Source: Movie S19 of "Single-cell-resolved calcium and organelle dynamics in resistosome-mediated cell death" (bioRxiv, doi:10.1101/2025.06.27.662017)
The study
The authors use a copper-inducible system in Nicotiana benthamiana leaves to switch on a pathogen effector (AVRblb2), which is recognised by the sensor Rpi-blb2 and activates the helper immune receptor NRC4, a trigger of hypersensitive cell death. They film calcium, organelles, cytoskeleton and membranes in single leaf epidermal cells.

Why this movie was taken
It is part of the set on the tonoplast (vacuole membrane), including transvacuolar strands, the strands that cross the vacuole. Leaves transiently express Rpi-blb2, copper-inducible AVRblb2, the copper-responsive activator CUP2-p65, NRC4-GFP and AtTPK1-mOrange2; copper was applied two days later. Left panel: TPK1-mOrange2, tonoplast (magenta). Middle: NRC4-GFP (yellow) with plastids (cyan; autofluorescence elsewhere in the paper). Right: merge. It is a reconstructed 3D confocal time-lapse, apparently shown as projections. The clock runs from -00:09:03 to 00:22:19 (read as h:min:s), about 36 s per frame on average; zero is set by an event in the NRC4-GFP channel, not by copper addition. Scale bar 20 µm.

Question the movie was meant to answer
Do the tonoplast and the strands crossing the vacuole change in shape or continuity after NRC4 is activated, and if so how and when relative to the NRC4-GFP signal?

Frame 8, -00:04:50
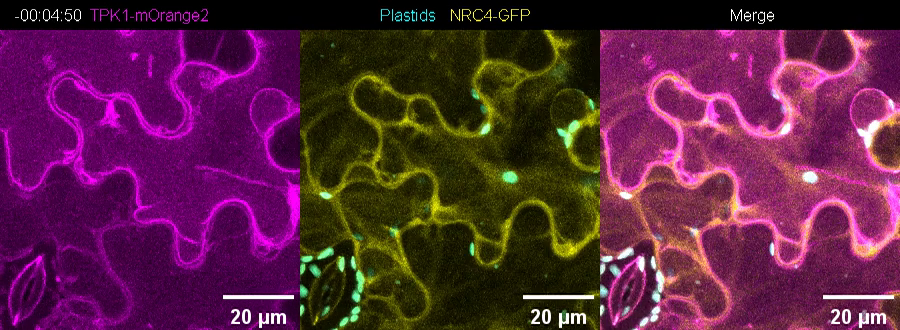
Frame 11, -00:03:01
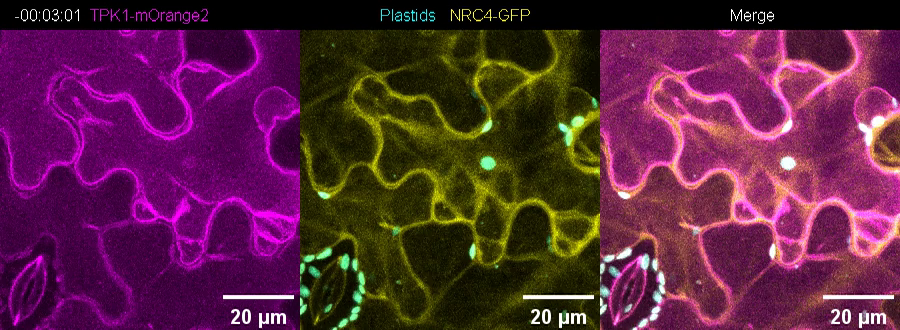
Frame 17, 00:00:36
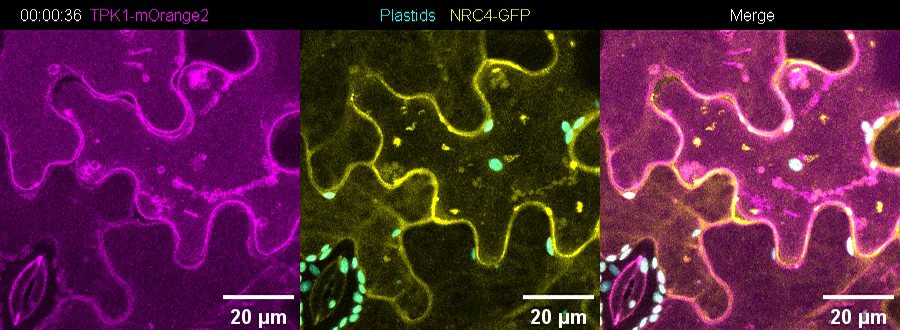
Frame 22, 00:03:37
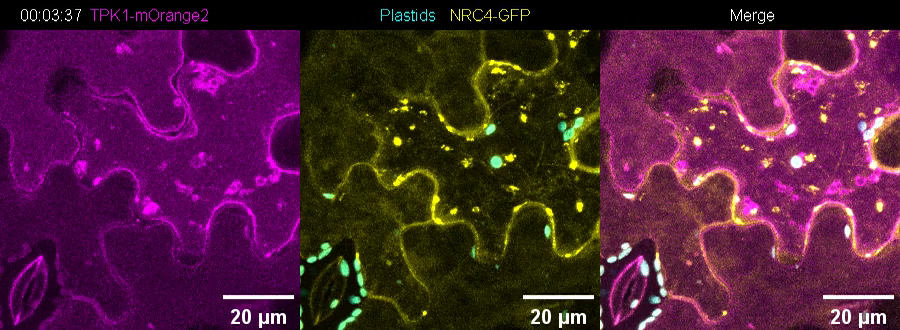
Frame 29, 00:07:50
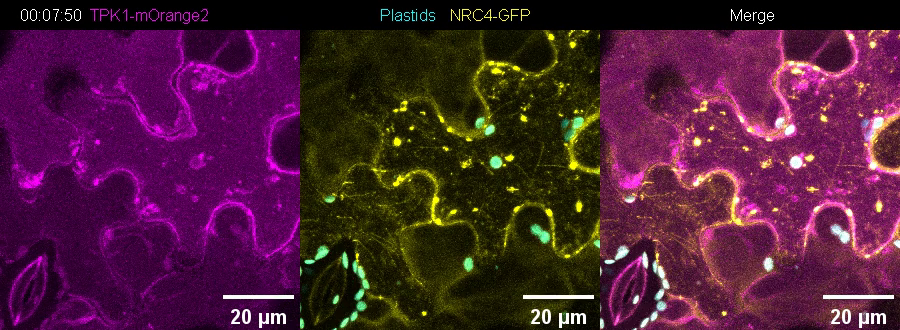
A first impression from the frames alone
Tonoplast strands stiffen and pearl before NRC4 puncta are visible. Frames: the strands are smooth and remodelling at -00:03:01. They are thin and straight around -00:01:13, beaded in TPK1 at -00:00:37 and isolated clumps by 00:01:48. First puncta appear about -00:00:01. The interior plastid slows before the beading. Known: membrane tubes pearl when tension or cytoskeletal support changes, and plant strands depend on actin. Inference: the cytoplasm loses actin support or is hit by an ion or osmotic change before NRC4 clusters become resolvable, so puncta may be a late sign of activation rather than the trigger of vacuole failure. NRC4-GFP is already rising at the periphery, so this is not shown to precede activation.

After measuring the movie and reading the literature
Vacuole strands bead just before immune-receptor clusters appear
In one dying leaf cell, the strands that cross the vacuole turn into strings of beads and break up, starting zero to one frame (up to about 36 s) before the immune receptor forms visible clusters; the paper already shows this in the same strand.

Cause is untested here, and the timing rests on one cell and one frame. With that said, the sequence the reader described is real. In the central cell, a long strand over the arched lobe is still being remodelled at -3:01, thin and straight at -1:13, beaded in the tonoplast marker at -0:37 and broken into clumps by 1:48. Roughness along its right arm rises from 0.064 at frame 14 to 0.128, 0.165 and 0.230 in the next three. This supports the visual reading only within that strand: smooth, fainter strands elsewhere score 0.14 to 0.33. The field does not drift, and one plastid slows by -1:13.

Puncta start at frame 16 with strict thresholds. With a loose one, 1 or 2 of 21 isolated spots already start at frame 15, the first beaded frame. The lead is therefore zero to one frame. Receptor signal at the cell edge rises by about -3:37, so beading does not precede activation, which agrees with the paper's own claim that NRC4 acts before puncta are visible.

Loss of actin support is plausible but not shown. In the actin movie, another cell, filaments freeze at roughly -1.9 to -1.1 min, remain visible at -0:26 and are mostly gone by +0:25 to +0:51. If clocks are comparable, beading follows the stop in movement but not the loss of filaments. An osmotic or ionic cause remains open.

None of the three other tonoplast movies gave a clear second example: S18 is too slow, and S17 and S23 offered no strand that could be followed. I opened no movie without the effector.

The source paper reports this finding. The text describes strands blebbing about two minutes before puncta and then fragmenting, Fig. 6G shows this same strand, and Fig. S15 draws it beside actin arrest. Figures 5, 7, S10, S11 and S12 add no second strand. What is left is a caution: matched by eye, the figure's zero is movie time 1:12, so its two-minute lead is about half a minute or less on the movie's clock.

In print, latrunculin B removes such strands in tobacco cells (PMC12945979), and pearling is known in axons (PMC11706780, abstract). The observation is confirmed, already published by these authors, and scored low.

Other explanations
(1) Osmotic or ionic change raising membrane tension or swelling strand cytoplasm, independent of actin: about 28%. For: calcium rise drawn about 6 min before puncta (Fig. S15); osmolarity alters pearling in axons (PMC11706780, abstract only). Against: nothing measured here. May act together with the best explanation.
(2) Beads are ER vesicles or organelles lodged in strands: about 8%. For: ER becomes dispersed bodies at puncta time (Fig. 6A-B). Against: bead outlines carry TPK1 and become ring-like.
(3) Projection, focus or display artefact: under 4%. For: part of the roughness rise may be contrast loss. Against: no drift, and beads hold their places over several frames.
On order only: small puncta missed before beading cannot be excluded; the loose threshold puts 1-2 of 21 isolated spots at the bead frame, and sub-resolution clusters are invisible.

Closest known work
Nearest, opened: the source preprint; same strand, same order, same cytoskeletal suggestion. Left over: only the time-zero offset. PMC12945979 (passages opened): in tobacco BY-2 cells latrunculin B abolishes transvacuolar strands and oryzalin does not; no beading in the passages read. PMC3466136 (passages opened): lace plant developmental cell death, more strands early, actin breakdown before tonoplast rupture; no beading in the passages read. PMC11706780 (abstract only): pearls-on-a-string in mouse axons set by membrane mechanics. PMC4411111 and PMC1190192 (abstracts only): vacuole bulbs and strands without immune cell death.

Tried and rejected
Drift and repeated frames excluded. Bead spacing unreliable. Roughness failed on the left arm and upper-right strand, and smooth neighbour strands scored 0.14-0.33, so it is not a detector of beading between strands. Puncta threshold sweep: frame 16 at 3-4 SD, a few spots at frames 14-15 at 2 SD. Search for a repeat in S17, S18, S23: none clear. Whole-field motion correlation in S19 includes neighbours and was not used for timing. Pixel-level matching to Fig. 6G could not be run because figures are not available to scripts.

